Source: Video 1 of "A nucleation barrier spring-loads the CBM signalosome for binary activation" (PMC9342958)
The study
The authors use fluorescent reporters, FRET-based cytometry and light-controlled proteins in yeast and human cells to study how the CBM proteins assemble and how this relates to activation of the transcription factor NF-κB.

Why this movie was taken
It follows BCL10 and NF-κB together in living cells after a stimulus. The cells are HEK293T with their own BCL10 gene knocked out, given back BCL10-mScarlet from a doxycycline-inducible promoter, and also expressing EYFP-p65 (an NF-κB subunit). They are stimulated with PMA, a protein kinase C activator; the matching figure uses 10 ng/ml. Left panel: BCL10-mScarlet in an intensity colour scale (apparently dark blue low, orange to white high). Middle: EYFP-p65, yellow. Right: Hoechst, marking nuclei, grey. All three show the same field. Spinning-disk confocal, 37°C, one image every 10 min; the printed clock runs from 0 to 190 min in the usable frames. That 0 min is the moment of PMA addition is likely but not stated. Scale bar 10 µm.

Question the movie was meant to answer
How are BCL10 and p65 distributed within each cell, and does either distribution change after PMA, and when?

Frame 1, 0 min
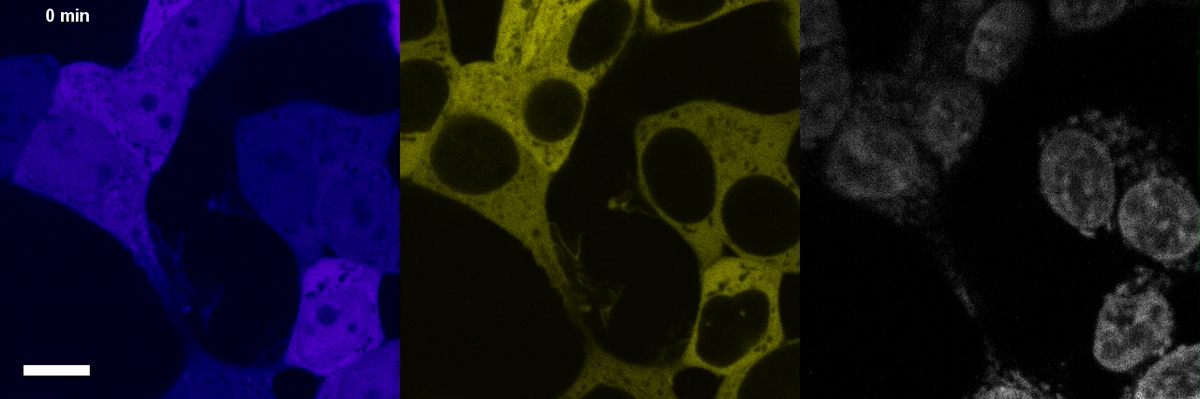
These HEK293T cells carry a signalling relay that, from other work, runs from protein kinase C to NF-κB. PMA activates PKC, which relieves autoinhibition of a CARD-family scaffold (in HEK293T probably CARD10). The scaffold's exposed CARD domains can template BCL10 into filaments. These recruit MALT1 and TRAF6 and activate IKK, which triggers destruction of IκB, the inhibitor that keeps p65 out of the nucleus. Because BCL10-mScarlet replaces the missing endogenous protein, the movie can ask in each cell whether BCL10 assembles, and how that relates in time to p65 entry.

At 0 min the relay looks off at both ends. BCL10 is soluble, spread smoothly through cytoplasm and nucleus with no bright filaments or puncta; the round dark patches inside nuclei are probably nucleoli that exclude it. Its level differs several-fold between neighbours, as expected from variable transgene expression, yet even the richer cells hold it dispersed, so abundance alone has not driven visible assembly. p65 fills the cytoplasm and leaves the Hoechst-marked nuclei dark, consistent with retention by IκB. One BCL10-rich cell has a few tiny p65 spots in its otherwise dark nucleus; their nature is unclear, and they do not amount to general nuclear entry.

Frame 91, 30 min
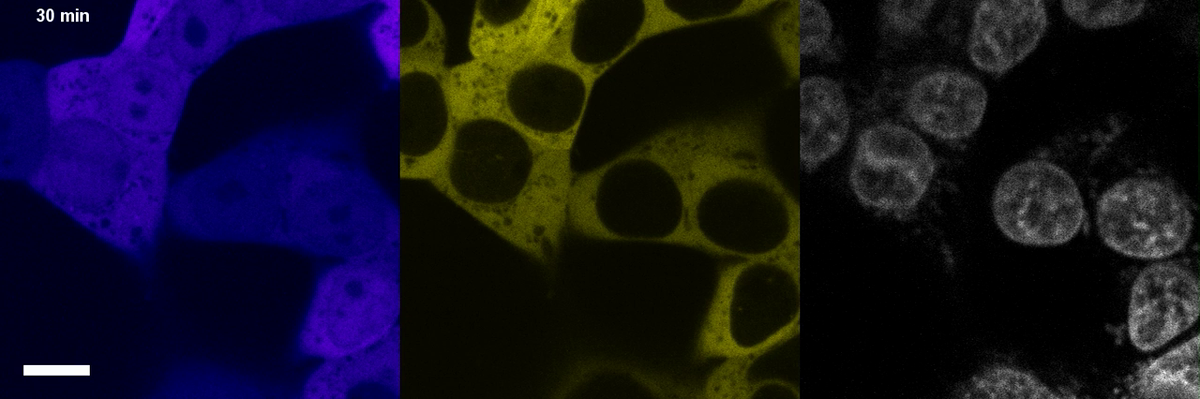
Thirty minutes in, neither end of the relay has visibly switched. BCL10-mScarlet stays soluble in both rich and poor cells, with no filaments or bright puncta, and p65 still fills the cytoplasm around dark nuclei, so most IκB is probably intact. In fibroblasts, high doses of TNF, which bypasses BCL10, bring p65 to its nuclear peak in about 30 min (PMC3942427). If PMA was added at 0 min, the delay here probably lies in PKC and CARD activation or in starting the first BCL10 filament; assemblies too small to resolve cannot be excluded. Activation of the scaffold is the likelier slow step, because in this study's other movie light-clustered CARD9 CARD sets off visible BCL10 assembly within about 6 min.

What the cells do change is shape. The BCL10-poor pair draws in its upper margin and shifts toward the neighbouring cluster, which loses its long thin process between 10 and 20 min, while one of the pair's nuclei goes from oval to rounder. PKC can remodel actin and adhesions, but ordinary motility or a changed focal plane could contribute. Faint p65 spots persist in the nucleus of the BCL10-rich lower-right cell while the rest of that nucleus stays dark, so they are not the start of general nuclear entry.

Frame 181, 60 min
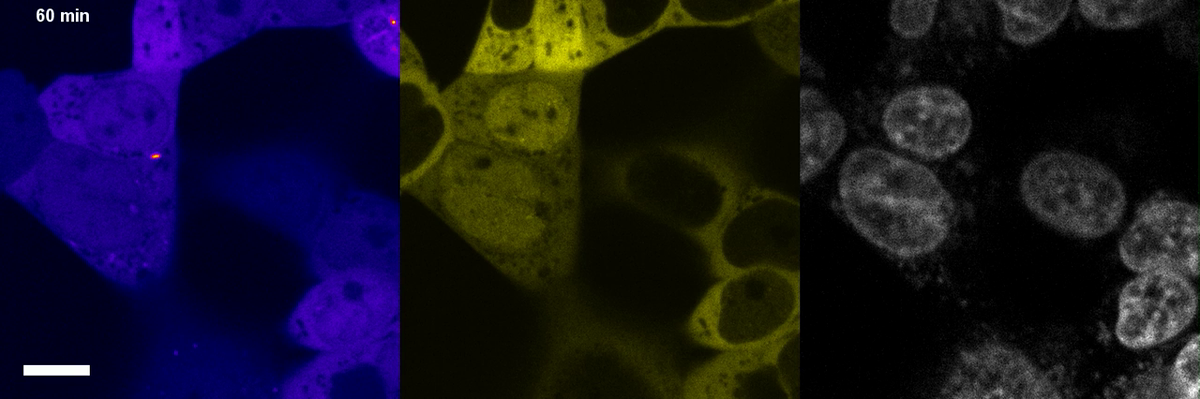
The relay has now switched on, but only in some cells. In the two BCL10-rich cells of the left cluster, BCL10 begins to assemble by 40 min, as a bright punctum at one cell's edge and fainter ones in its partner. p65 enters both nuclei in step: barely in the partner at 40 min, to about two thirds of the cytoplasmic level in both by 50, and to about 1.5 times it by 60, leaving nucleoli dark. Probably IKK is now destroying IκB faster than it is remade. A third BCL10-rich cell, at the upper-right edge, also forms bright puncta by 50 min.

Most BCL10 stays diffuse, so a small assembled fraction seems to suffice. By 60 min a short rod about 1–2 µm long lies near the pair's border, a shape that fits a filament or bundle.

BCL10 abundance alone does not set timing: the cell just above the pair holds nearly twice as much, yet stays diffuse and keeps p65 out. A rare nucleation step might explain this. Beside it, a cell with no detectable BCL10 also keeps p65 out, as expected if the response needs BCL10. The lower-right cell shows slight p65 entry by 60 min without a clear assembly, which could be out of plane or too small to resolve.

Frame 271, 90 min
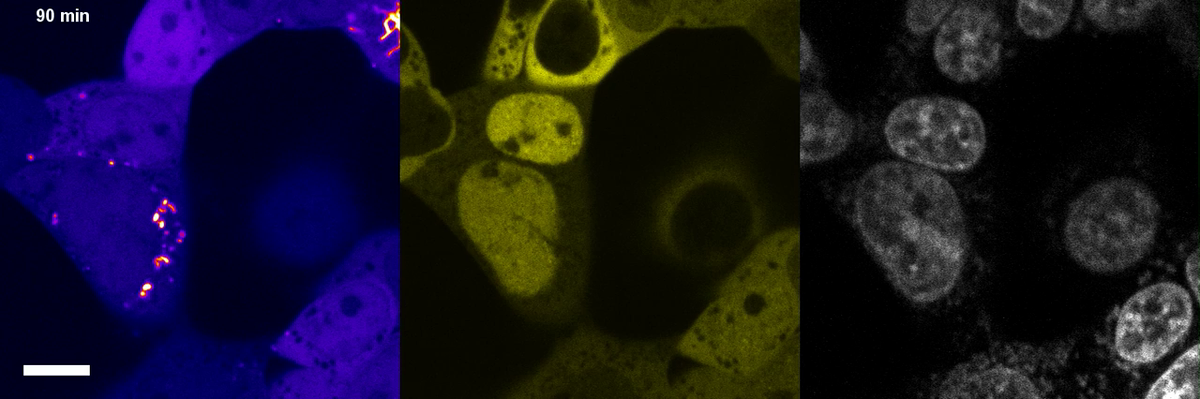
The two responding cells of the left cluster now go fully on, and p65 entry runs ahead of bulk BCL10 assembly. Nuclear p65 rises from about 1.5 times the cytoplasmic level at 60 min to about 2.6 times at 70 and over 3 times by 80, then climbs more slowly as the cytoplasm empties. BCL10 assemblies keep growing: a few short rods at 70 min become bright clusters along one side of the lower cell by 90, while its partner, with fewer and smaller assemblies, concentrates p65 just as well. A small assembled fraction therefore seems enough for a strong IKK signal. Diffuse BCL10 begins to dim in the lower cell's cytoplasm, probably as filaments recruit soluble molecules. Both nuclei also widen by about a third between 30 and 90 min, perhaps because the cells flatten.

Other cells follow at their own pace. The third cell, at the upper-right edge, builds a dense filament network by 70 min. The lower-right cell shows its first clear BCL10 punctum at 70 min and reaches about equal nuclear and cytoplasmic p65 by 80–90. Its BCL10-poor neighbour carries a punctum at 80 min and lets some p65 in, and two cells along the top edge begin p65 entry by 80 with little visible BCL10 assembly. The BCL10-richest cell, above the pair, remains diffuse, its nucleus dark, which still fits rare nucleation.

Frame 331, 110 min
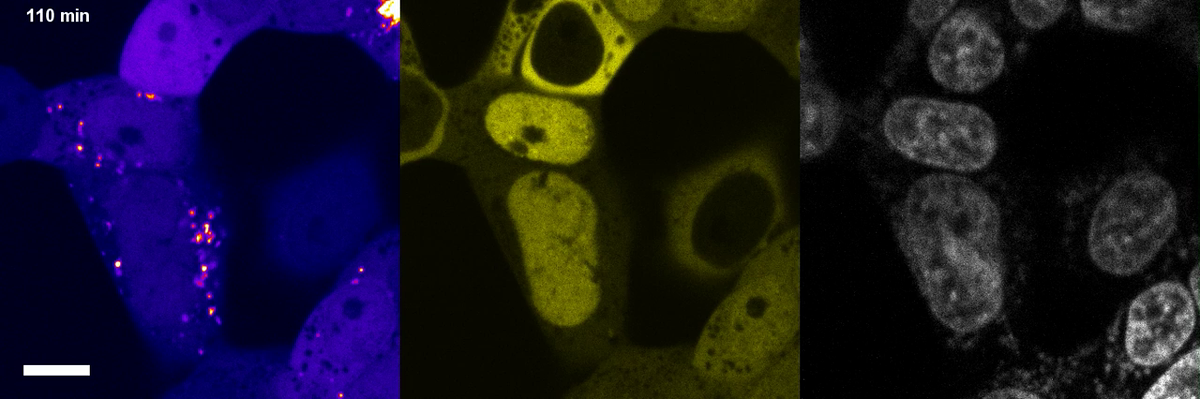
The relay spreads to more of the field as each cell reaches its own threshold, while the two responding cells of the left cluster hold it on. Two cells along the top edge, between the BCL10-richest cell and the filament-filled one, now raise nuclear p65 above the cytoplasm, although their BCL10 remains mostly diffuse in this plane. In the pair p65 stays concentrated in both nuclei, so IKK activity is probably still outpacing resynthesis of IκB, itself an NF-κB target gene product. In the lower cell, the few thick BCL10 clusters of 90 min become thinner, branched pieces at 100, then many smaller puncta along the same side by 110, with another bright one opposite. Filaments may be breaking, being transported or, as reported in T cells, shortened by autophagy (PMC8184007); movement through the focal plane could also contribute. This cell also withdraws its left margin by 100 min and narrows, its nucleus elongating.

The partner gains puncta, including a short assembly at its border with the BCL10-rich cell above. Whichever cell owns it, that neighbour remains diffuse and keeps p65 out. The lower-right cell gains brighter BCL10 puncta, and its nuclear p65 edges to about 1.2–1.3 times the cytoplasmic level, suggesting weaker activation than in the pair. The isolated BCL10-poor cell still excludes p65 from its nucleus.

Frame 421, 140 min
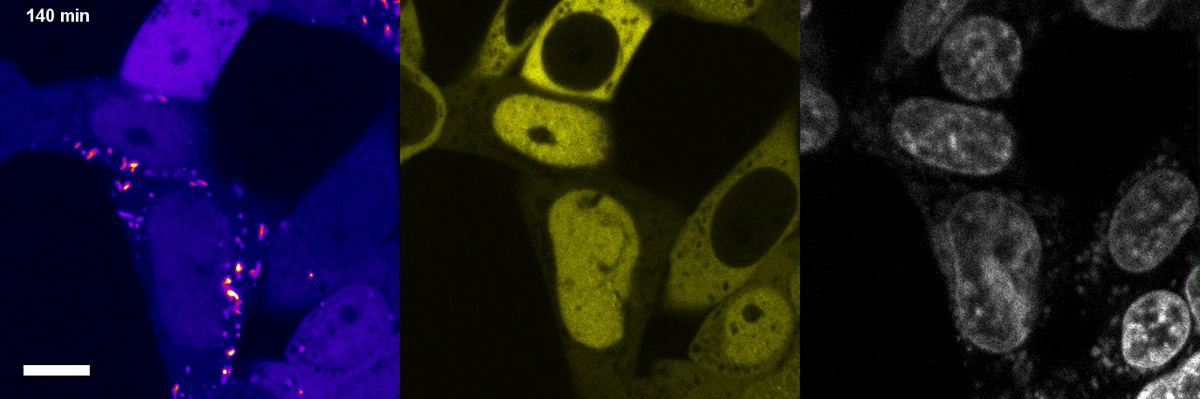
The two responding cells keep the relay on for a further 30 min. p65 stays concentrated in both nuclei, four to six times the cytoplasmic level, with no visible return. In other cells given TNF, resynthesised IκB often pulls p65 out again in cycles of about two hours (PMC2747007), so persistent BCL10 assemblies may be sustaining IKK here. The upper-right cell with the dense filament network also proves to be on: its nucleus edges into view at 130 min, rich in p65.

The pair's assemblies remain dynamic. In the lower cell, puncta line one side of the nucleus at 120 min, nearly surround it by 130, and by 140 include coarser pieces, one curved and about 2 µm long. Transport, clustering or filament growth could each produce this. Diffuse BCL10 in the pair's cytoplasm has fallen to roughly half its starting level, more than in the nuclei. The BCL10-rich neighbour does not dim, so this is not bleaching; filaments are probably drawing first on cytoplasmic BCL10, though thin cytoplasm could contribute.

The lower-right cell's nuclear p65 rises to nearly twice its cytoplasm, a slow strengthening. The BCL10-rich upper cell remains diffuse and off. The BCL10-poor cell spreads toward the lower cell yet still excludes p65, so contact with a responder has not switched it on; one punctum near its lower border has uncertain ownership.

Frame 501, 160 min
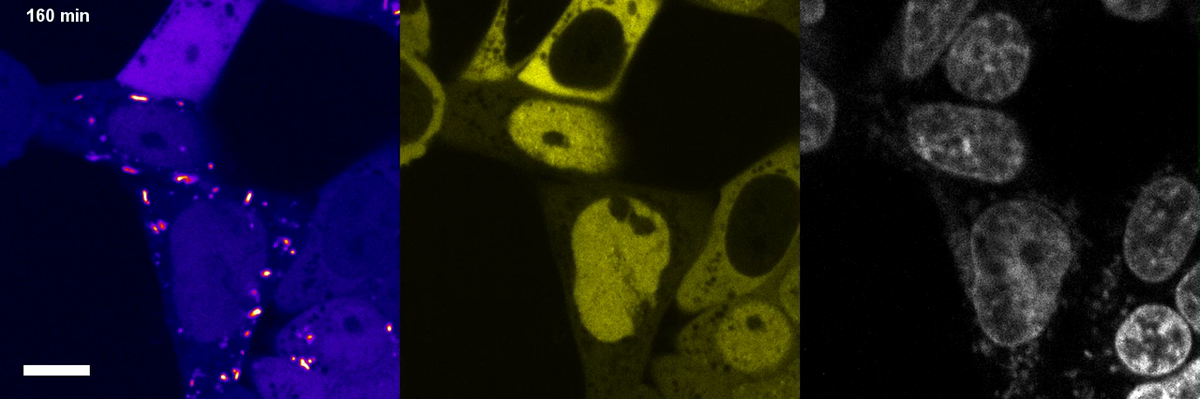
The lower-right cell now assembles BCL10 more openly, supporting the idea that its relay is strengthening late rather than staying off. The scattered puncta it has shown since 70 min become several bright pieces by 150 min and a cytoplasmic cluster beside the nucleus by 160, while nuclear p65 holds at about twice the cytoplasmic level. p65 was already partly nuclear before this bulk assembly, so the earlier small puncta, or assemblies out of plane, may have started signalling; this cell's response remains weaker than the pair's. At the field's edge beside it, a nucleus that probably belongs to the second BCL10-poor cell also holds more p65 than its cytoplasm, so a low BCL10 level does not bar a response.

The pair's relay stays on, with p65 still nuclear. In the lower cell, the dense side clusters give way to separate short rods spread around the nucleus, probably through transport or breakage, while the nucleus shortens, widens and becomes more lobed; the p65-poor gaps at its upper end may be nucleoli or folds.

At the partner's border with the BCL10-rich cell, a faint assembly becomes a bright rod 2–3 µm long, yet that neighbour stays diffuse and excludes p65. The rod probably belongs to the partner, and its contact does not seed the neighbour. The BCL10-poor cell pressed against the lower cell also remains off.

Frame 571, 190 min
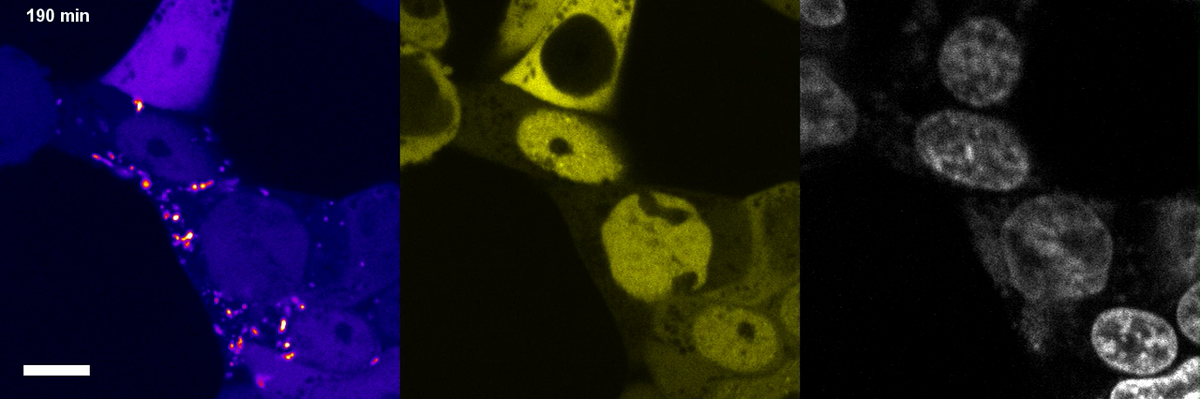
The relay stays on in the pair to the end of the movie: p65 remains concentrated in both nuclei, two hours after it became mostly nuclear, so IκB resynthesis has not visibly reset it. The lower-right cell's nuclear p65 holds at about twice the cytoplasmic level, as at 160 min, so its slower response seems to have levelled off well below the pair's.

A late responder now appears. The BCL10-poor cell beside the lower cell begins to let p65 in at 170 min, when its nucleoli stand out dark against a brightening nucleus, and nuclear p65 climbs from about 15% of the cytoplasmic level at 160 to about 40% at 180. A few BCL10 puncta appear at its rim at the same time. Entry probably continues to 190, but the nucleus is then blurred and cut by the field's edge.

BCL10 assemblies persist but keep moving. In the lower cell, the rods around the nucleus give way to clusters along its left margin and below, while its nucleus shifts and rounds. Cell movement and transport probably contribute; clusters near the lower-right cell have uncertain ownership. The p65-poor gaps join, and another at the nuclear edge opens toward cytoplasm, favouring folds over nucleoli.

The partner's border rod bends by 170 min and becomes compact by 190, yet the BCL10-rich neighbour stays diffuse and off, consistent with each cell needing its own nucleation event.

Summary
In the pathway known from other work, PMA activates PKC, a CARD scaffold templates BCL10 filaments, and IKK destroys IκB, releasing p65 into the nucleus. From 0 to 30 min both ends look off: BCL10 is diffuse and p65 is cytoplasmic. By 40 min two adjacent BCL10-rich cells form their first bright BCL10 puncta, and p65 begins to enter their nuclei. Nuclear p65 passes the cytoplasmic level by 60 min and is about three times it by 80, while most BCL10 is still soluble; the ratio then climbs to about five or six. Assemblies multiply, roughly halve the diffuse cytoplasmic pool and keep rearranging, and p65 stays nuclear to 190 min. Other cells switch later and at different speeds: a filament-rich cell at the upper-right edge, the lower-right cell (p65 balanced by 80–90 min, about twofold nuclear from 140), two cells at the top edge (from about 80–110), and BCL10-poor cells, one starting only at 170. The BCL10-richest cell never visibly responds. Rare nucleation followed by filament growth would explain the delay and the differences between cells, but neither PKC activity nor nucleation itself is visible.

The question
BCL10 starts diffuse through cytoplasm and nucleus, and p65 starts cytoplasmic (0–30 min). In the responding pair, BCL10 forms cytoplasmic puncta and rods from 40 min while p65 moves into the nucleus, clearly at 60 and strongly by 80. Both changes persist to 190. Other cells make the p65 change between 60 and 190 min, some with few visible assemblies. The BCL10-richest cell keeps both proteins in their starting distributions throughout, and a cell with no detectable BCL10 keeps p65 out while its nucleus can be judged (30–140 min).

The movie answers this clearly for the pair and partly overall. Ten-minute intervals and a single plane cannot establish which change comes first; in the lower-right cell slight p65 entry (60 min) comes one image before the first clear punctum (70 min). Few cells, several cut by the field's edge, no unstimulated control and an unconfirmed PMA time leave cause and exact delay open.

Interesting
1. Abundant BCL10 and contact with an assembling cell are not enough. A BCL10 assembly persists at the partner's border with the BCL10-richest cell, which holds nearly twice the pair's level yet stays off through 190 min, while BCL10-poor cells respond. Membranes may confine the seeds, or this cell may lack active PKC or CARD scaffold. Observation confident, cause uncertain. Test: seed BCL10 optogenetically in one cell of a touching pair, and separately in non-responders.

2. Bright assemblies appear only in cytoplasm, although the nucleus also holds BCL10, which remains diffuse there and falls less than the cytoplasmic pool. Seeds may be cytoplasmic, with slow exchange across the nuclear envelope. Moderately sure: the non-responder does not dim, which argues against bleaching, but thin cytoplasm could contribute. Test: nuclear photobleaching, and a light-controlled seed targeted to the nucleus.

3. p65 entry differs in timing, speed and extent between cells. The pair goes from about 0.2 to 1.5 times the cytoplasmic level in 20 min (40–60) and ends at five to six; the lower-right cell levels off near two. IκB resynthesis may balance weak IKK activity, or part of the response may not need large assemblies. Moderately sure of the difference, since hidden assemblies are possible. Test: three-dimensional imaging with an IκB reporter, a BCL10 polymerisation mutant, and cycloheximide to block IκB resynthesis.

